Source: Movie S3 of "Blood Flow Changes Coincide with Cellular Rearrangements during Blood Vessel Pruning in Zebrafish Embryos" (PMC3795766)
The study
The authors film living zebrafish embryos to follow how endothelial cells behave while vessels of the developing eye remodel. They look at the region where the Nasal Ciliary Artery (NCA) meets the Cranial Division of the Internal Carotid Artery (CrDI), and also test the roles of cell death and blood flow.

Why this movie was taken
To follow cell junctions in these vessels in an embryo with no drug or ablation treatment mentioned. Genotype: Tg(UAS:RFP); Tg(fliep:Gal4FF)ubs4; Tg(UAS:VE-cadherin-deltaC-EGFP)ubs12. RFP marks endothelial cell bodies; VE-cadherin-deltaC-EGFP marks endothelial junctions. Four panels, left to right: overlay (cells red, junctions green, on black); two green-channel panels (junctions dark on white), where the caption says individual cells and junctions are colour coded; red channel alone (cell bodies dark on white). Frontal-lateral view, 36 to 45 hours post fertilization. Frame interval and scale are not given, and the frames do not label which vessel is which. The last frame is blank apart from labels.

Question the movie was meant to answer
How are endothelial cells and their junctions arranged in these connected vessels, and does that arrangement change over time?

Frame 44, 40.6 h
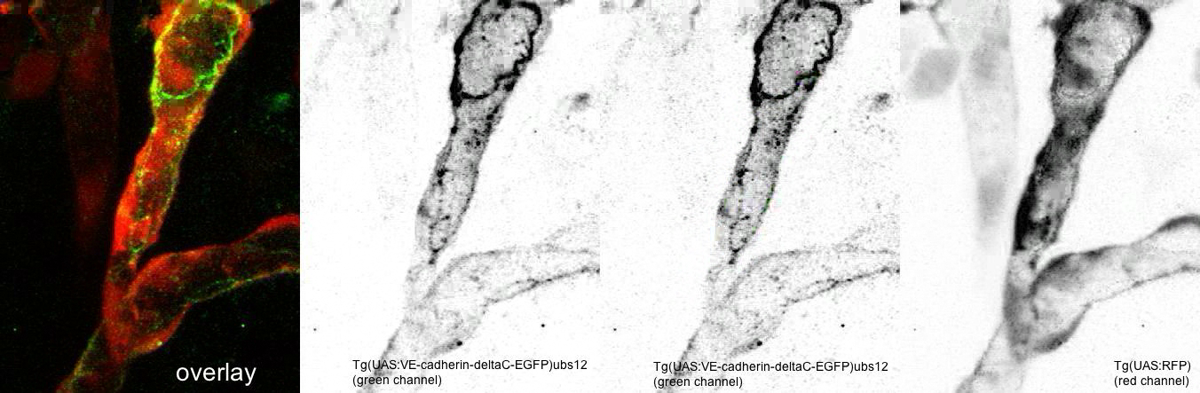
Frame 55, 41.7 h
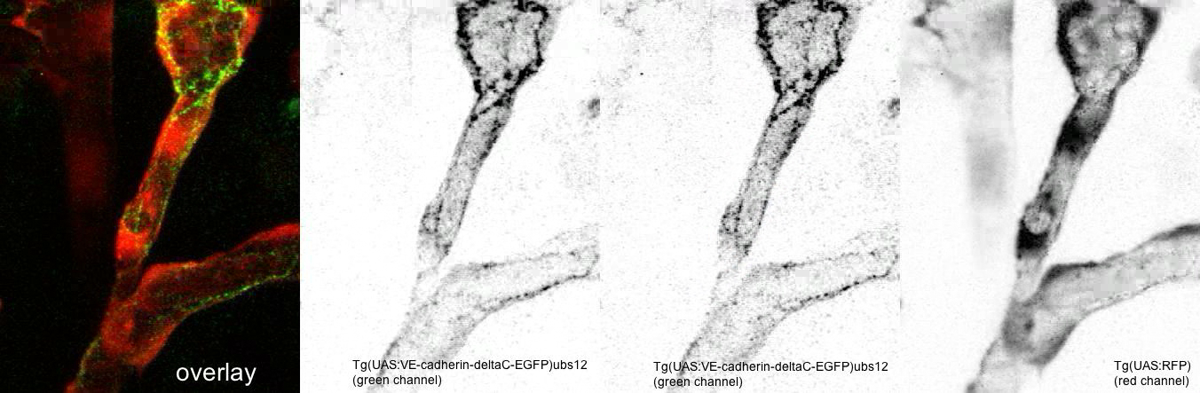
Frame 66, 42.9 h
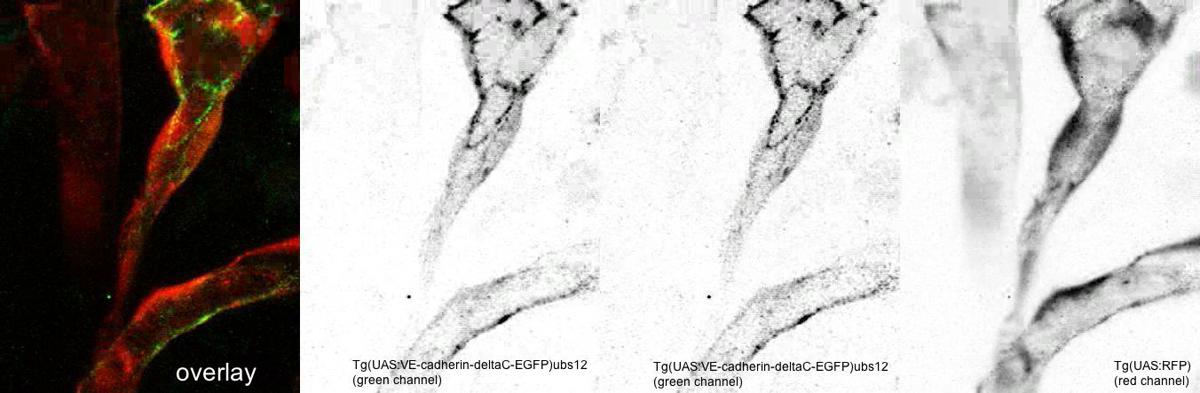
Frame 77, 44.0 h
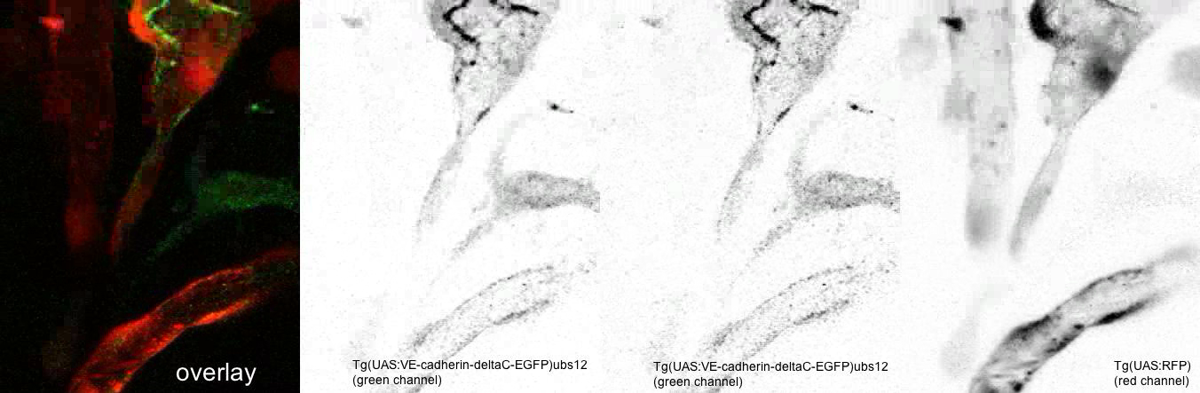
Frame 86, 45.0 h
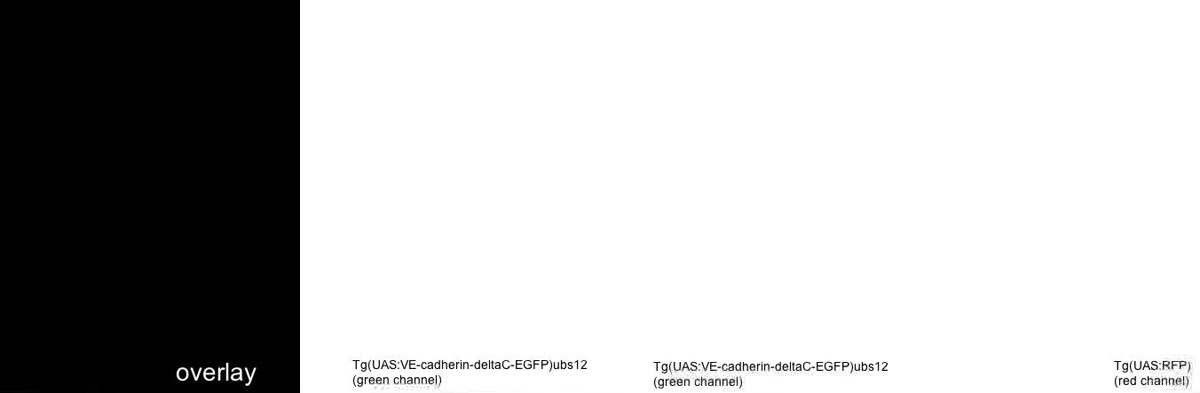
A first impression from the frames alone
A lobed, tailed body appears next to the stub as its lower cytoplasm and pocket disappear. Seen: at 42.7 h a faint RFP-positive, lobed body with a tail lies just outside the stub. It is absent in the 42.1 h and 42.9 h images shown. In the same interval the RFP-dense lower cytoplasm and rounded pocket are lost. The notes do not mention this body. Inference: it could be a macrophage visiting the pruning site, a fragment shed by the retracting cell, or an unrelated migrating cell. The first two would weaken the reading that all cytoplasm simply moves up into the broad vessel. Its low RFP compared with the vessel makes a fresh endothelial fragment less likely.

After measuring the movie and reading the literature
A wandering cell beside a pruning eye vessel
A faint, irregular body appears in one image beside a shrinking eye vessel after most of the shrinkage had happened; it looks like a passing cell more than a piece of the vessel, but its identity and any link to the pruning are untested.

When the nasal ciliary artery joins the dorsal carotid branch of the zebrafish eye, the dorsal branch thins and detaches. The first reader saw a faint lobed body beside the thinning part at 42.7 h. Whether it is a macrophage, a shed fragment or a passer-by cannot be settled here: there is no macrophage reporter, death marker or depth.

The body itself is real, as one event in 1 of 60 new images. Frames 57-61 repeat frame 56, and the body is in frame 64 only. It has a rounded part, a side lobe and a split tail in the overlay and RFP panels. Its RFP is 36 display units above background; empty tissue has an SD of 3.9.

Its link to the loss of cytoplasm is weak. The lower segment's RFP fell from 377 to 160 thousand units by frame 63, about 83% of the fall to frame 65, before the body was seen. In projection the body meets the upper bulge of the segment, and lies 9-31 pixels from the thinning part. One measurement favours shedding: the body's total RFP, 60 thousand units, is close to the 57 thousand lost between frames 63 and 64. Some of that returns in frames 65-66, so part of the drop is movement.

Similar bodies do pass elsewhere. The closest match is at 39.0 h, far from the segment. In Movie S5, lobed DsRed bodies move and change shape within avascular eye tissue. That fits a motile cell, and macrophages are known between the eye and brain, with precursors moving on superficial eye vessels.

The frequency is not equal, however, and this counts against a chance passer-by. Transient bodies are in 2 of 36 new images before frame 62 and 10 of 24 from then on, and 6 of the 12 lie near the former attachment site (filtered by hand). Recruited phagocytes or debris would give this pattern. Uncovered tissue or changed image scaling might add to it; I did not separate these. Movie S4 shows fragments at the pruned site and a mobile red body marked by the authors, and microglia eat dying endothelium in brain pruning.

I favour a motile cell (0.70), slightly more often passing than recruited, over a shed fragment (0.17). The paper does not mention this body, and Fig 2 does not show it. It already reports endothelial death, and normal regression in 95.1% of eyes after macrophage knockdown, so nothing it says is challenged.

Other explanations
1. Phagocyte drawn to the pruning site (0.28, included above). For: the late and near-site excess of bodies; Movie S4 fragments and mobile red body; microglia eat dying endothelium in brain pruning. Against: this body is in 1 image only, not at the tip, with no bright inclusions; one like it is present at 39.0 h far away.
2. Fragment shed by the retracting cell (0.17). For: total RFP 60 thousand units against a 57 thousand drop in the lower segment between frames 63 and 64; upper end meets the segment in projection; fragments are real in Movie S4. Against: the segment regains 14-28 thousand units in 65-66, 83% of the loss came earlier, contact is at the bulge and not the thinning part, and the body is gone by the next image.
3. Other cell type passing through focus or the crop (0.10). A faint, static RFP patch in frames 1-20 shows other RFP-positive structures exist; late branched cells with green signal appear from about 43.4 h.
4. Compression or held-frame artefact (0.03): new image, two panels, sharp lobes.

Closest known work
Nearest: PMC8651297 (opened in passages): macrophages in the mesenchyme between eye and brain and microglial precursors moving on superficial ocular vessels at 30 hpf. Same region, near stage; it has a macrophage reporter and, in the passages read, no pruning.
PMC6031709 (opened in passages): microglia engulf apoptotic endothelial cells in brain vessel pruning and are dispensable. Older larvae, labelled cells.
PMC3795766 (source, opened): endothelial death at this vessel, macrophages not needed.
PMC4401649 (opened in passages): pruning by rearrangement, no dying cells seen; same reporters, another vessel.
PMC5405983 (opened in passages): CrDI and NCA anatomy only.
PMC4401640, PMC6028026: search hits, not opened.
Left as new: only that one unidentified body stood beside this vessel in one image.

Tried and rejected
Held-frame artefact: rejected. Compression artefact: rejected. The simple blob filter missed the frame 64 body and the first transient detector mostly returned vessel edges; neither is used as evidence. The revised detector finds the visible bodies in 29 and 64 but keeps some edge hits, so the count was filtered by hand. A first row-based segment measure picked up the neighbouring vessel and was replaced. Search for fli1-driven label in macrophages found nothing usable; not claimed. My first draft favoured an unrelated passer-by more strongly; the 2 of 36 against 10 of 24 count speaks against that and the probability is lowered.

